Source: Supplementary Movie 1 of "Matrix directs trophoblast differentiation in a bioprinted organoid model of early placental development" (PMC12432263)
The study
The authors grow ACH-3P cells, a human first-trimester trophoblast line made by fusing primary trophoblasts with a choriocarcinoma line, in three-dimensional matrices as a laboratory model of the early placenta. They compare cells embedded by hand in Matrigel with cells bioprinted in a synthetic polyethylene glycol matrix.

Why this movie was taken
It is part of the basic description of the cultures and shows the Matrigel condition; a companion movie shows the bioprinted one. Dissociated, filtered cells were seeded in a droplet of growth-factor-reduced Matrigel over agarose, in basic growth medium (Ham's F12 with 10% serum) changed every 3–4 days. No drug or differentiation factor is described for these cultures. Single panel, transmitted-light greyscale time lapse from an IncuCyte, with no fluorescent marker. Images were taken every 6 h; the printed clock runs from 0d 0h 0m to 10d 18h 0m. The printed field is 3.98 x 2.93 mm; scale bar 900 µm.

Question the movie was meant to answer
How do single ACH-3P cells embedded in Matrigel behave over time, and what is the size, shape and outer surface of anything they form?

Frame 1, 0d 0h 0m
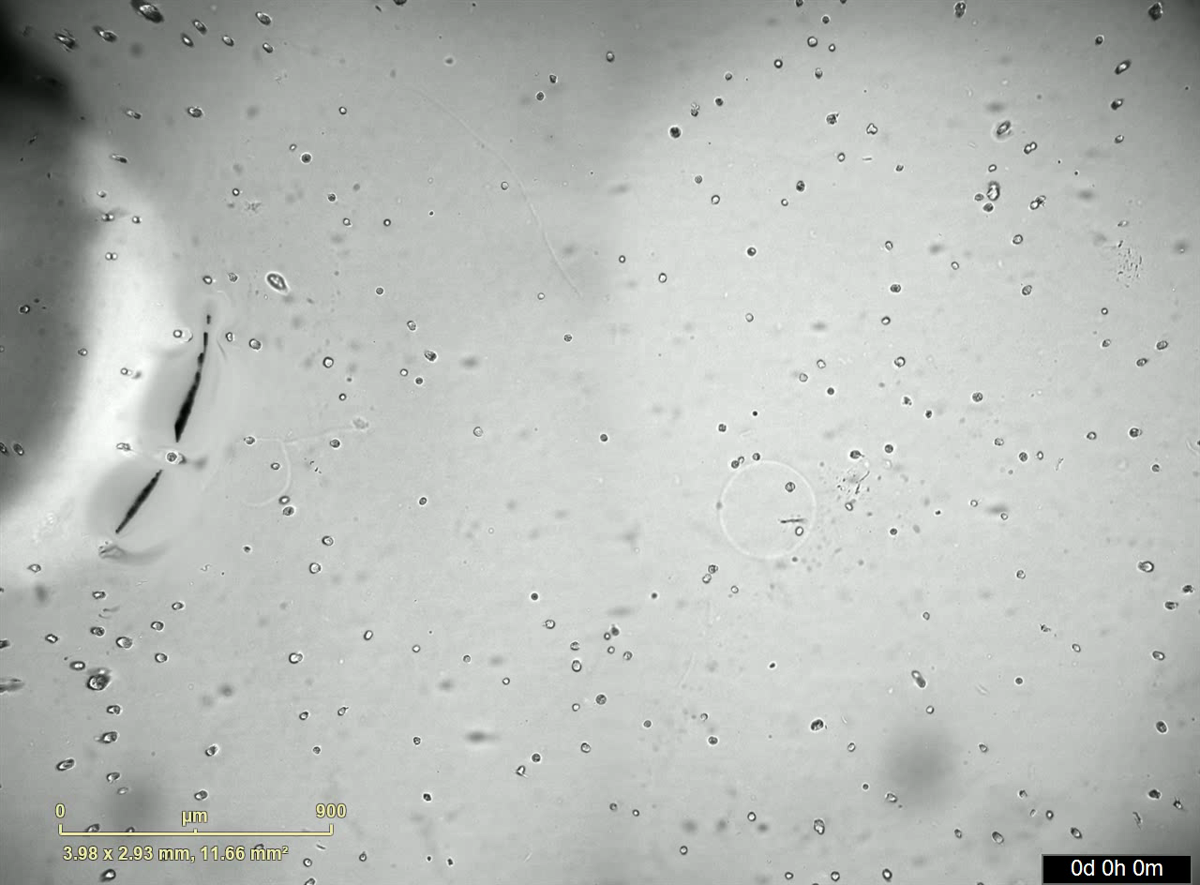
ACH-3P cells are a proliferative, mixed trophoblast line: the choriocarcinoma parent supplies sustained division, while the primary first-trimester parent contributes trophoblast character. In earlier work the line carried markers of proliferating cytotrophoblast beside an HLA-G-positive, extravillous-like fraction that bears more pseudopodia (PMC2263055). In the placenta, cytotrophoblasts sit on a basement membrane and either renew themselves, fuse into syncytiotrophoblast, or become invasive extravillous trophoblast. Matrigel, rich in laminin and collagen IV, imitates that basement membrane and offers integrin ligands on all sides, and the agarose beneath discourages attachment to plastic. With serum but no added differentiation factor, the culture tests what single cells do by themselves: die, stay dormant, migrate and aggregate, or divide in place into organoids, whose margin could be smooth and cohesive or send out invasive cells.

At this moment the cells are dispersed and have built no tissue. Most are isolated, rounded and refractile, roughly 20–30 µm across, without visible protrusions, as expected after dissociation has removed cell contacts and before spreading or polarity is established. Blurred cells among sharp ones show that they lie at several depths in the gel. A few pairs and larger bodies are probably doublets or clumps that survived filtering, so not every later structure need be clonal. Without a viability marker, living and dying round cells cannot be separated; growth will have to reveal which are competent.

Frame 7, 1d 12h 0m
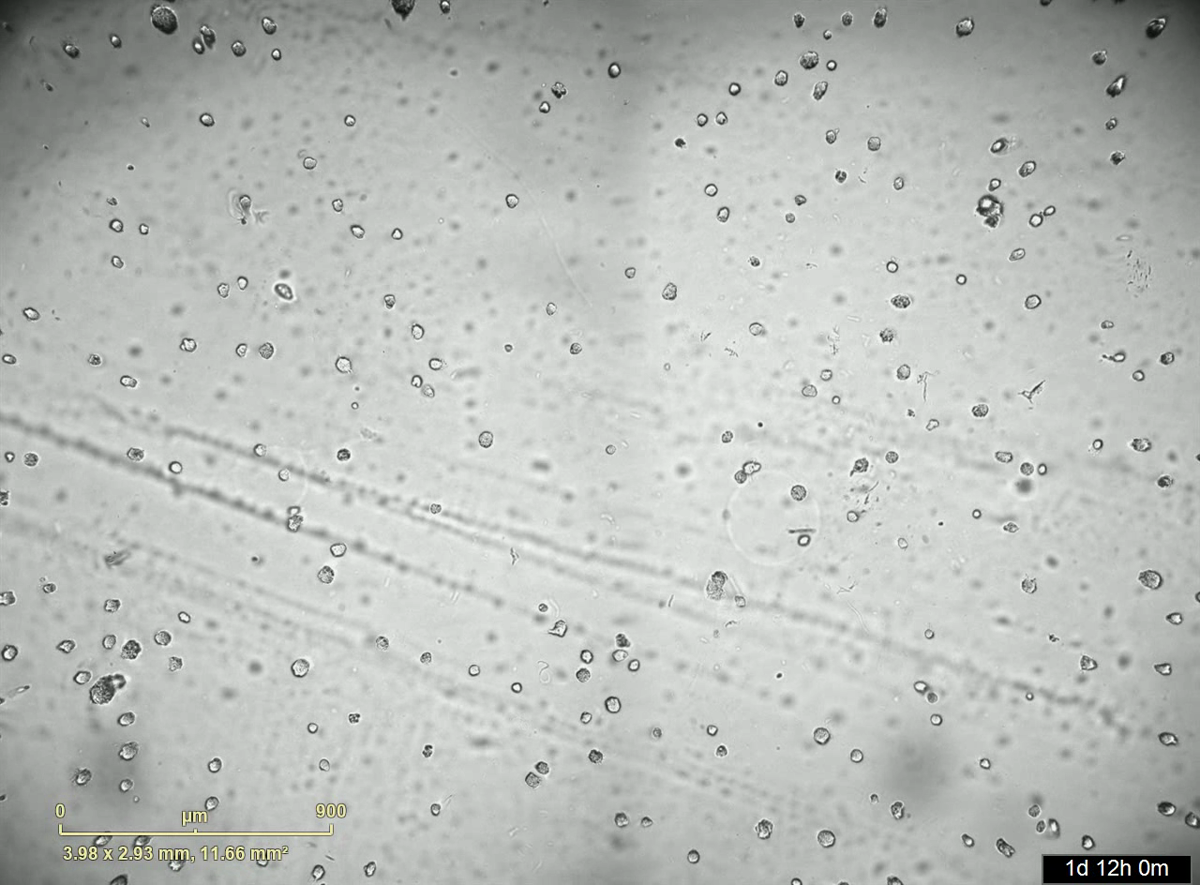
Many ACH-3P cells have survived embedding and begun to grow where they were seeded. Single bodies roughly 25–30 µm wide have become about 40–55 µm wide, enlarging gradually, a volume gain of about threefold. They keep essentially the same neighbours, with only small shifts, so local growth explains this better than migration and aggregation. Several now look granular or slightly lobed, as small clusters of daughter cells would. One or two divisions are the likely cause, although no division is resolved at 6 h intervals and cell swelling could contribute. Probably laminin–integrin signals and serum support survival and cell-cycle entry, while cadherin contacts and the surrounding gel keep daughters together.

Growth is uneven: some bodies remain small and dark, perhaps dormant or dying, while initially larger clumps stay larger, a head start unrelated to faster division. Most outlines remain compact, without clear invasive protrusions. The long blurred lines and many faint blurred dots appear together within 6 h and do not grow as the cells do. The lines look beaded, like rows of droplets, so they are more probably condensation or surface material outside the focal plane than migrating cell cords or extra cells.

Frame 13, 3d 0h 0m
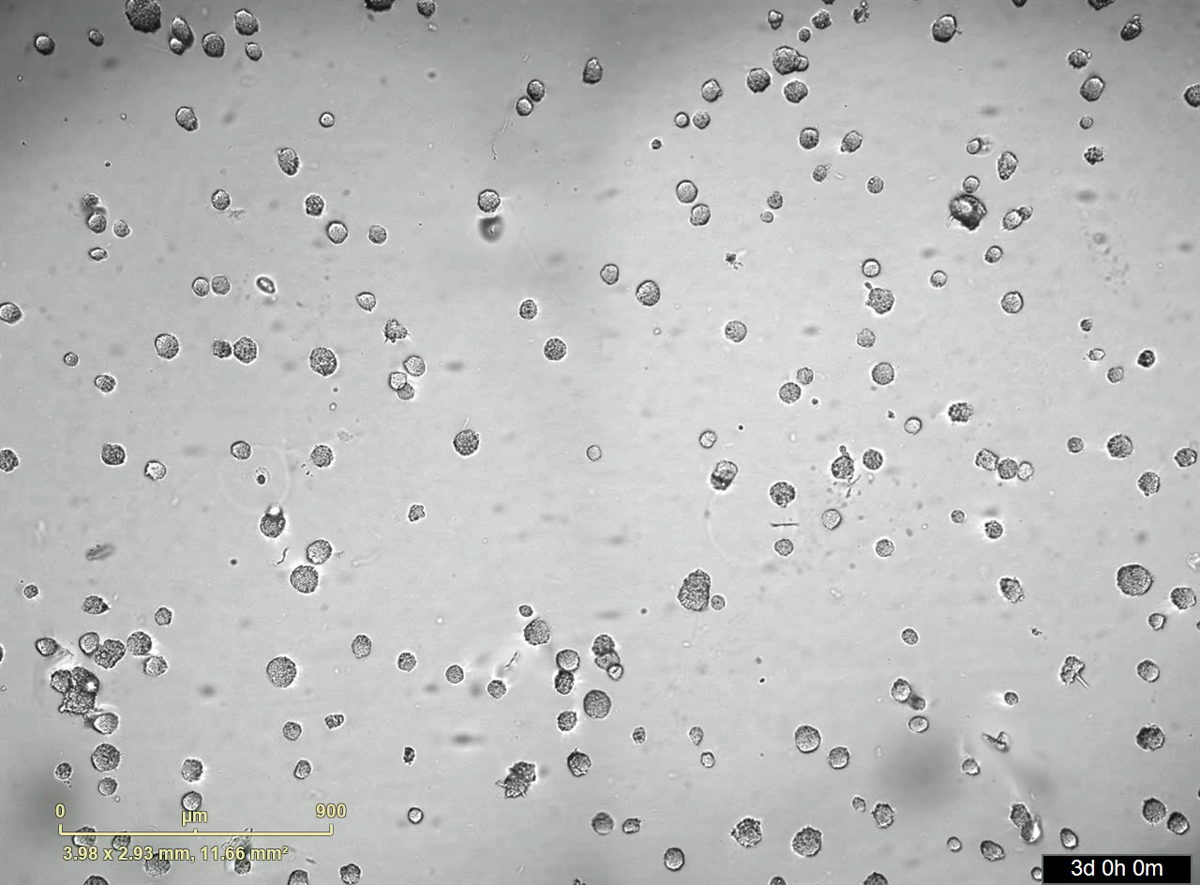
The ACH-3P clusters are now growing into multicellular spheroids, mainly by proliferation in place. Many bodies about 40–50 µm wide have reached 65–85 µm, the largest about 120 µm, and become densely granular, enlarging steadily while neighbours keep their arrangement. If they are roughly spherical, that is a three- to fourfold rise in volume, or a little under two rounds of division, assuming little swelling or lumen formation. Crowded spheroids now touch, so growth alone can bring colonies together.

The outer surface has diversified. From about day 2 many margins became knobbly, and a few clusters extend short projections. These may be loosely held surface daughters or protrusive cells probing the laminin-rich gel; shape alone does not establish extravillous differentiation. Other bodies remain smooth and small, probably slow-cycling or quiescent.

In the last 6 h many of those margins turn smooth, and outlines that had widened by about 7% in the previous 6 h fail to widen. The cells' granularity stays equally sharp, so a brief retraction is more likely than lost focus alone. The whole field also shifts by about 60 µm and the beaded lines vanish, as a medium change could do; the companion bioprinted culture shows fresh gas bubbles at this same clock time.

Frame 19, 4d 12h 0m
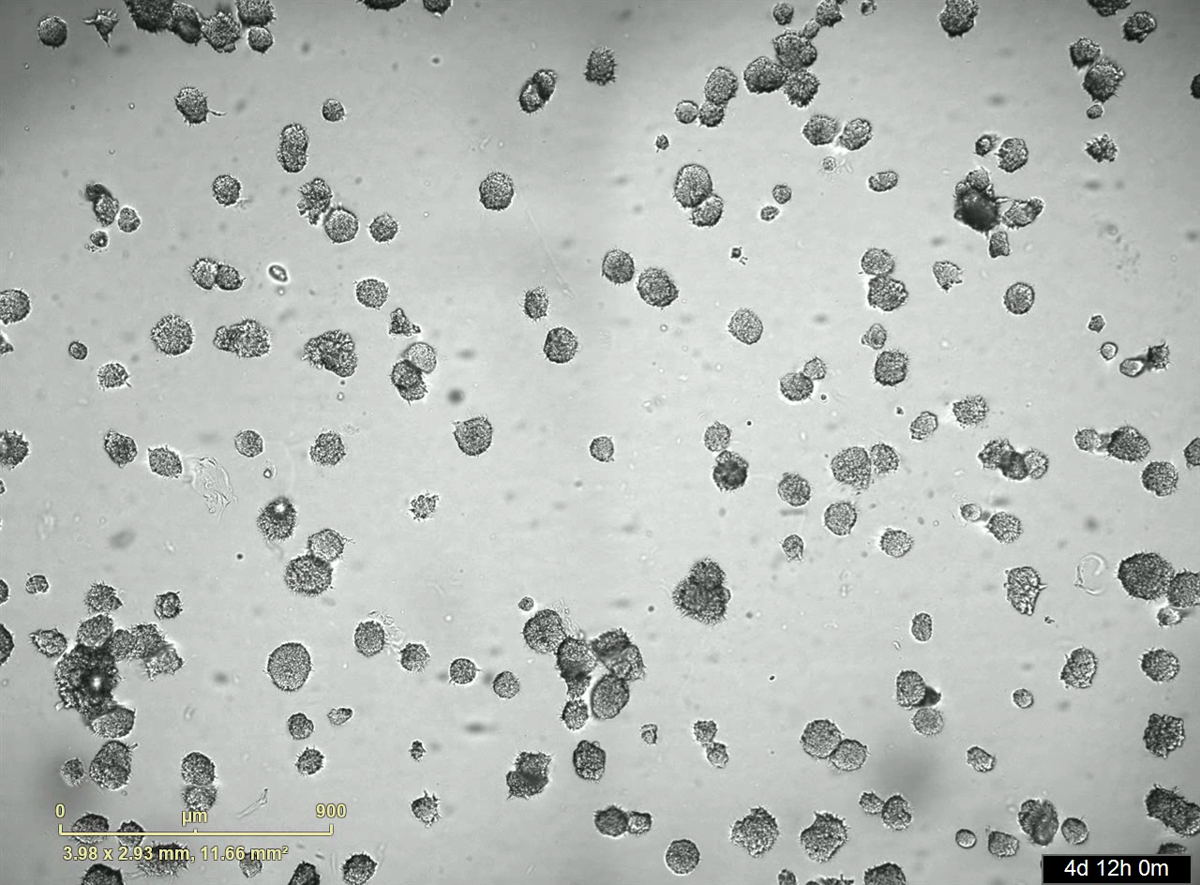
The ACH-3P spheroids keep proliferating, and their surface cells are increasingly engaging the matrix. Isolated spheroids about 65–90 µm across grow to about 95–140 µm, roughly a threefold gain in volume, or about one and a half doublings in 36 h if swelling and lumens contribute little. Some small, smooth bodies that I called probably quiescent now enlarge and turn granular, so at least those were only late starters.

Neighbouring colonies scarcely change position, yet their gaps close as they expand, producing multilobed groups. Internal boundaries often remain visible, so the colonies abut and may adhere, but complete fusion is not shown.

After about a day with mostly smooth margins, short spikes become widespread in the last 12 h, on small colonies as well as large ones, while a few large spheroids stay smooth. Size alone therefore does not set the surface form. Surface cells are probably extending actin-based protrusions along laminin and collagen. In other work the HLA-G-positive, extravillous-like fraction of this line carries more pseudopodia than the rest (PMC2263055), but spikes alone do not identify those cells here. No clear outward migration is visible, and invasive differentiation remains unproven.

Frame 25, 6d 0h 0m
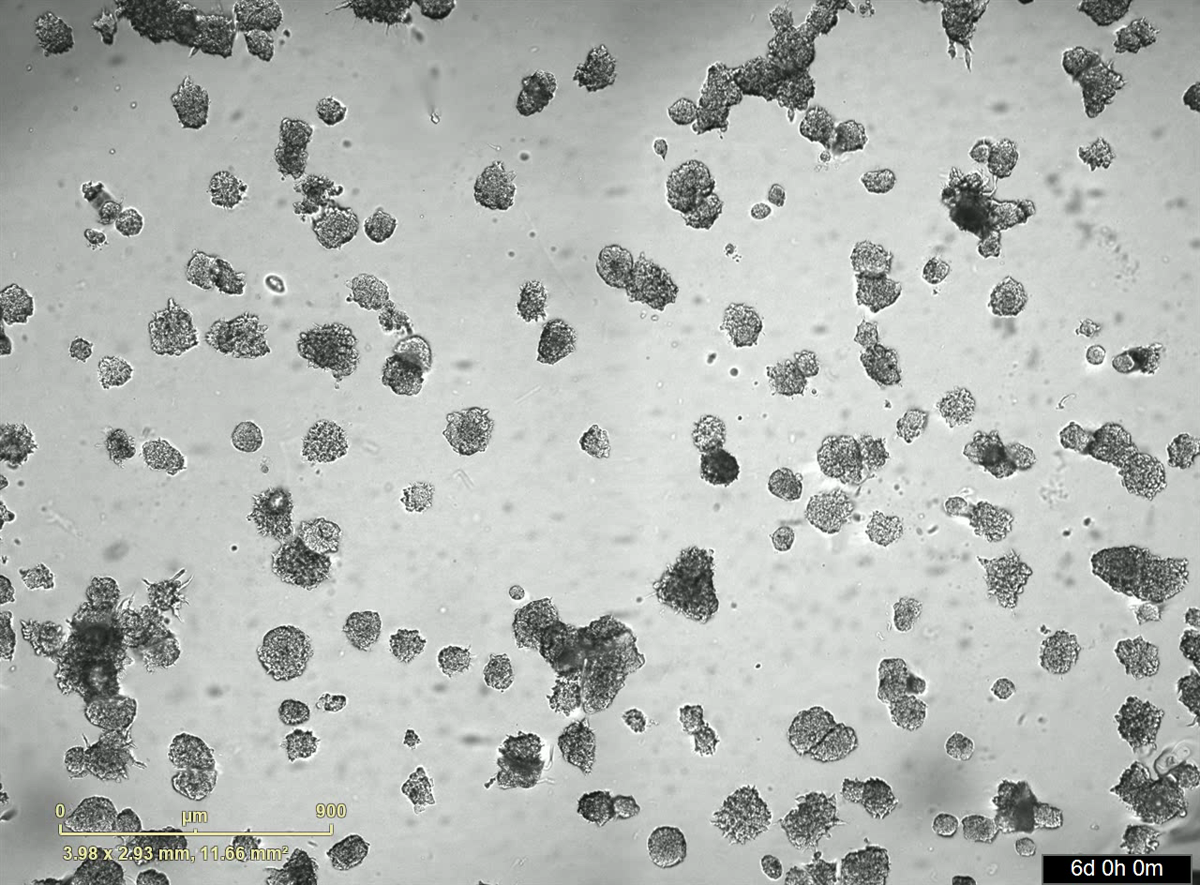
The ACH-3P colonies are now turning from separate spheroids into larger joined masses, because they keep growing where touching neighbours can adhere. Isolated spheroids widen from about 95–140 to 110–175 µm, roughly a 1.6-fold gain in volume in 36 h, so growth is slower than before. Some small bodies barely enlarge.

One three-lobed group loses its clefts and becomes a compact triangle, and the chains beside it become continuous, which suggests cadherin adhesion and cell rearrangement, probably with cortical tension. Another pair keeps a sharp seam, so contact does not ensure fusion. Darker masses could be thicker or contain dying cells.

Surface spikes spread and lengthen until about 5d 18h. Over the same time colonies across the field draw together by about 1–2%, so the gel is shrinking slightly, probably because many spiky colonies pull on it. Within the next 6 h many margins turn knobbly or smooth, tracked outlines narrow by about 2%, and the shrinkage nearly stops, while cell texture stays sharp. This supports real, temporary retraction, as at day 3. The companion bioprinted culture again shows new bubbles at this clock time, so medium renewal is a plausible trigger. A few colonies retain long spikes, but no cells clearly migrate away.

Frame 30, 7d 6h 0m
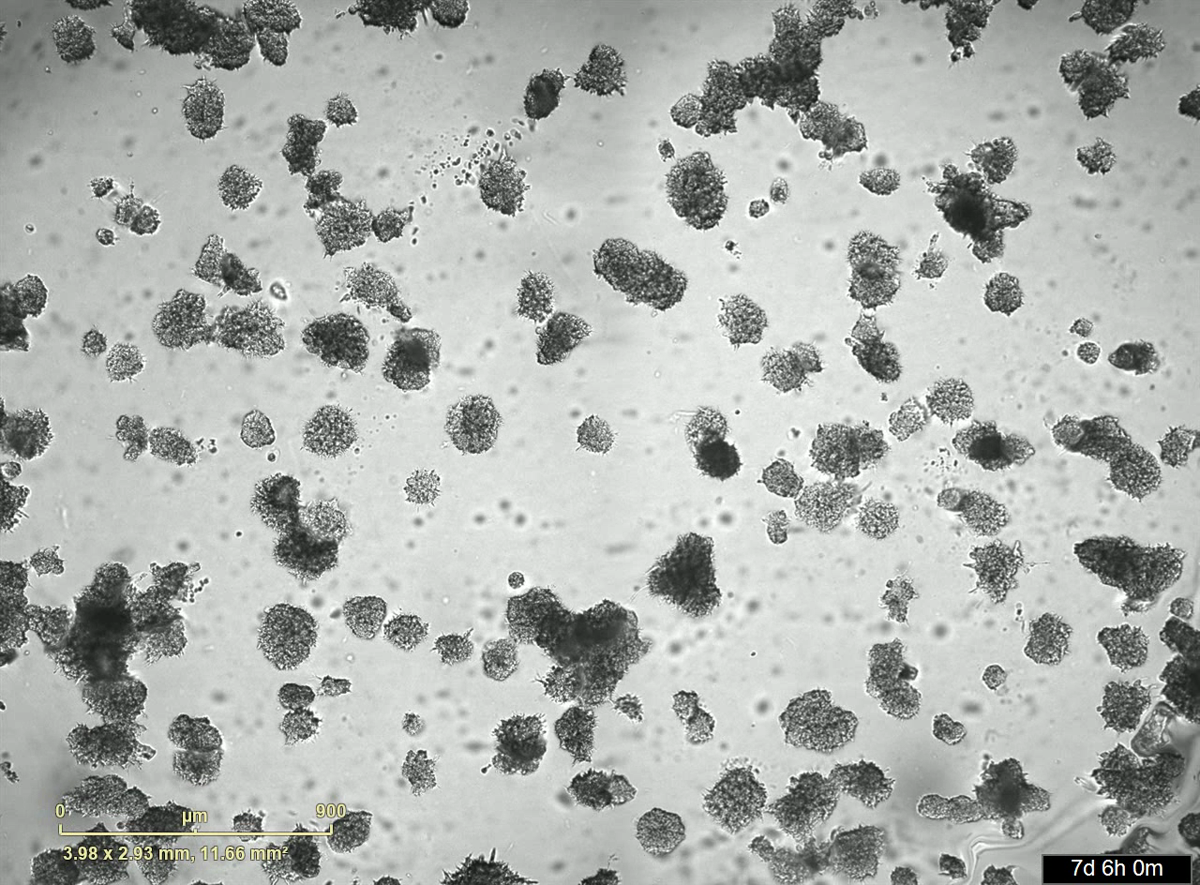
The ACH-3P colonies keep growing while joined neighbours reorganise into single tissue masses and the gel around them shrinks. Isolated spheroids widen from about 110–175 to 125–200 µm, roughly 1.4- to 1.9-fold in volume over 30 h if growth is even in all directions. The sharp seam between two touching spheroids fades within 12 h, and they become one bean-shaped mass; another pair becomes a smooth oval. Adhesion and cell rearrangement probably drive this, though cell-cell (syncytial) fusion cannot be inferred. A further pair still keeps its cleft, so merging rates differ.

The gel first relaxes by about 0.3% while margins are still smooth. Fine surface projections then return from about 6d 12h and become widespread, and the colonies draw together by a total of 2–3%, with folds forming at one corner. This pairing fits traction by protruding surface cells, although passive gel shrinkage is possible. One colony sends branched processes into the gel, and some extensions change or disappear within 6 h, suggesting dynamic probing rather than sustained invasion.

From 6d 18h, small particles accumulate beside a few colonies that remain intact. They may be shed cells or apoptotic fragments. Darkening masses fit greater thickness, but internal death remains possible.

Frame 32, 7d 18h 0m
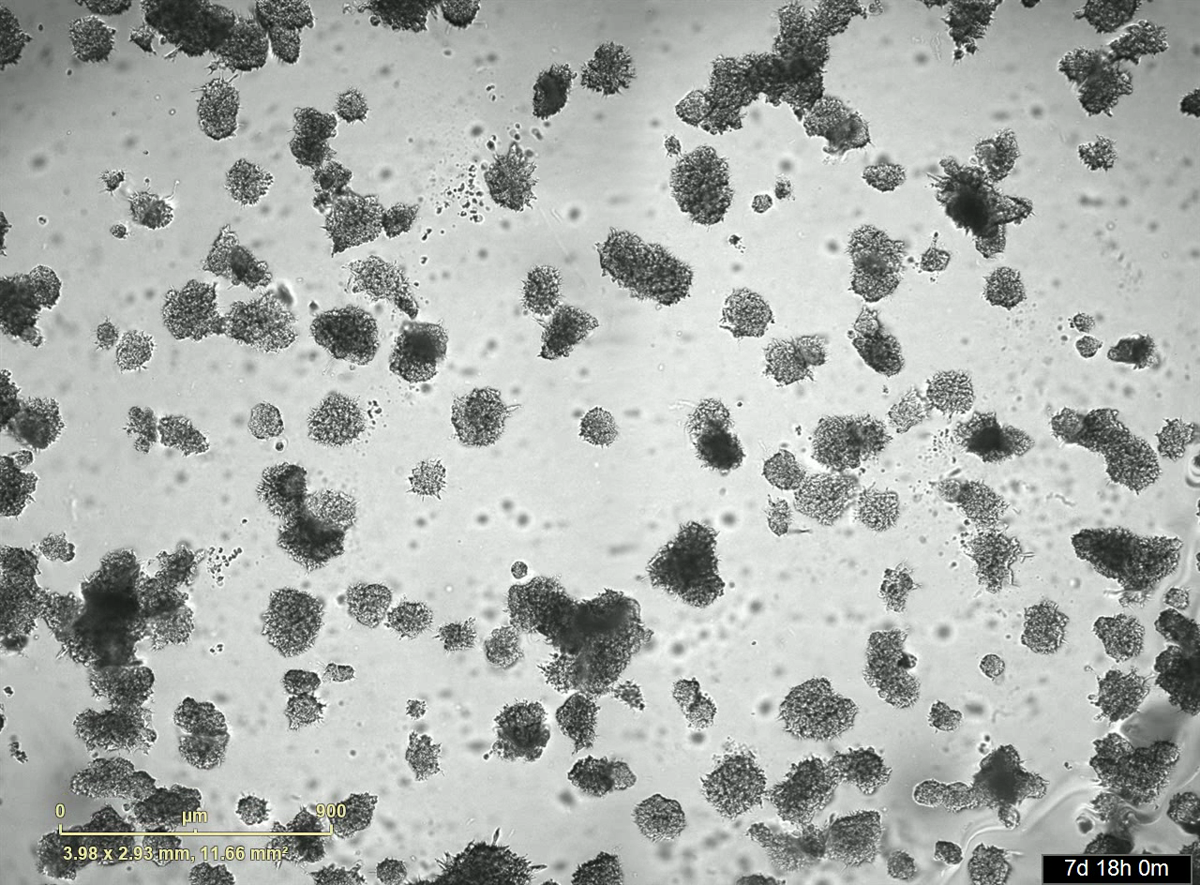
The ACH-3P colonies are now mainly remodelling their surfaces, contacts and surrounding gel, while gain in size is small. Isolated spheroids widen by only about 4% over 12 h, at most some 10–15% in volume even before longer spikes are discounted, so I cannot tell slower division from growth balanced by cell loss. Surface spikes become denser and longer, and several colonies extend fine processes tens of micrometres into the gel, yet their bodies stay compact and no cells clearly move away as strands. This still fits actin-based probing better than established invasion.

One small neighbouring pair draws together into a single spiky body, another sign of adhesion and rearrangement. Particles newly gather beside a previously clean, intact spheroid by 7d 12h, so local shedding is spreading; whether they are living cells or apoptotic fragments remains unknown.

The colonies keep drawing toward one another, by about 1.1% along one axis and 1.5% along the other in these 12 h, evenly across both intervals, as they have since about 6d 6h. Shared traction by the spiky colonies is the likeliest cause of this steady shrinkage, but passive gel deformation is still possible.

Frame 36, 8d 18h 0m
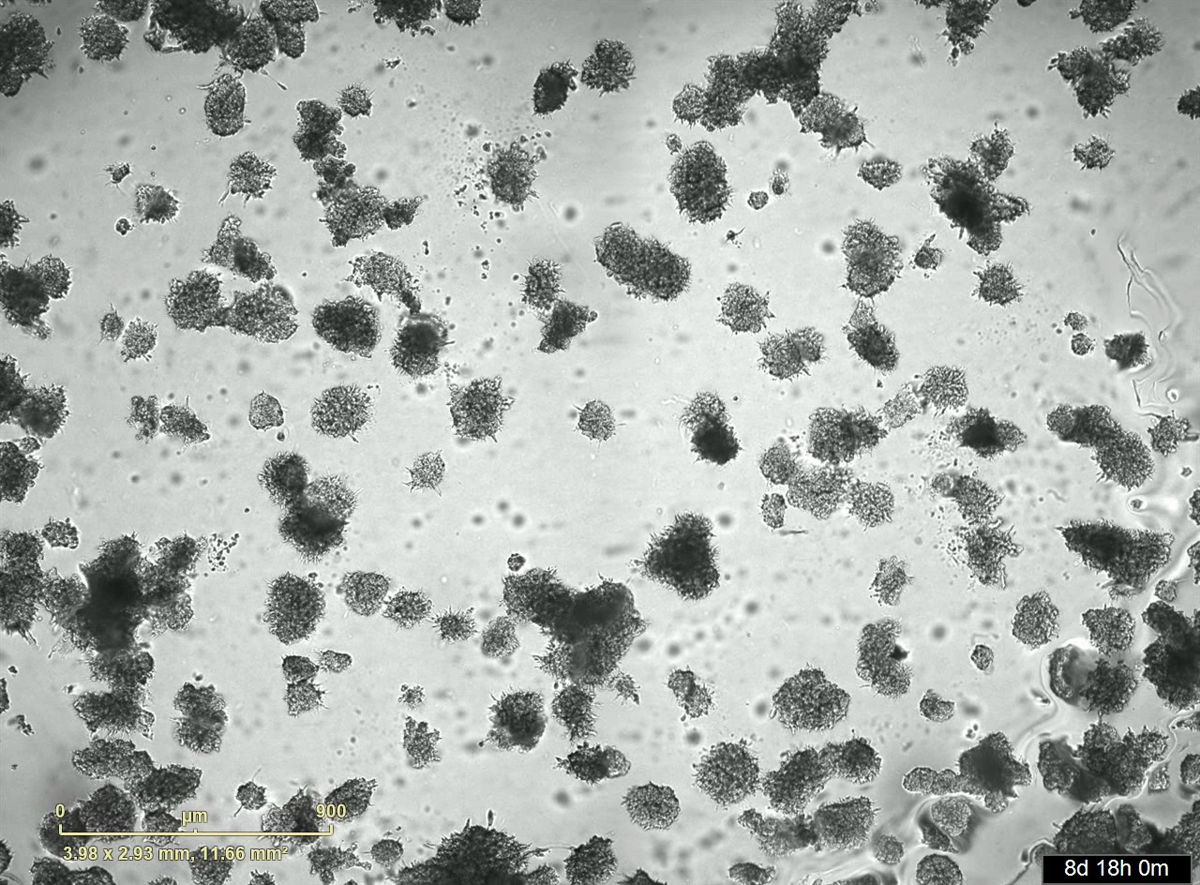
The ACH-3P colonies have nearly stopped expanding, and the shrinkage of the gel around them dies away. Isolated spheroids widen by only 1–2% in a day, so the slowdown at 7d 18h is now a plateau, at very different sizes from about 120 to 220 µm. Division may have slowed as nutrients run short or cells crowd, or shedding and internal death may balance it; outlines cannot separate these.

The colonies draw together by a further 1% or so, mostly before 8d 6h, and almost stop by 8d 18h. One close pair now touches, so matrix movement can bring colonies together without migration. New folds appear along one edge, and the folds and smooth, curved bodies already at the neighbouring corner spread, suggesting that the gel is buckling or lifting there. Cell traction and trophoblast proteases could contribute, but passive detachment is equally plausible, and a gel that has come loose could no longer be pulled in the same way.

Surface spikes persist and lengthen even as the gel stops shrinking, without outgrowing strands, so probing continues without clear invasion. Beside one intact colony, the shed particles disperse and establish no new colonies, which favours debris over invading cells.

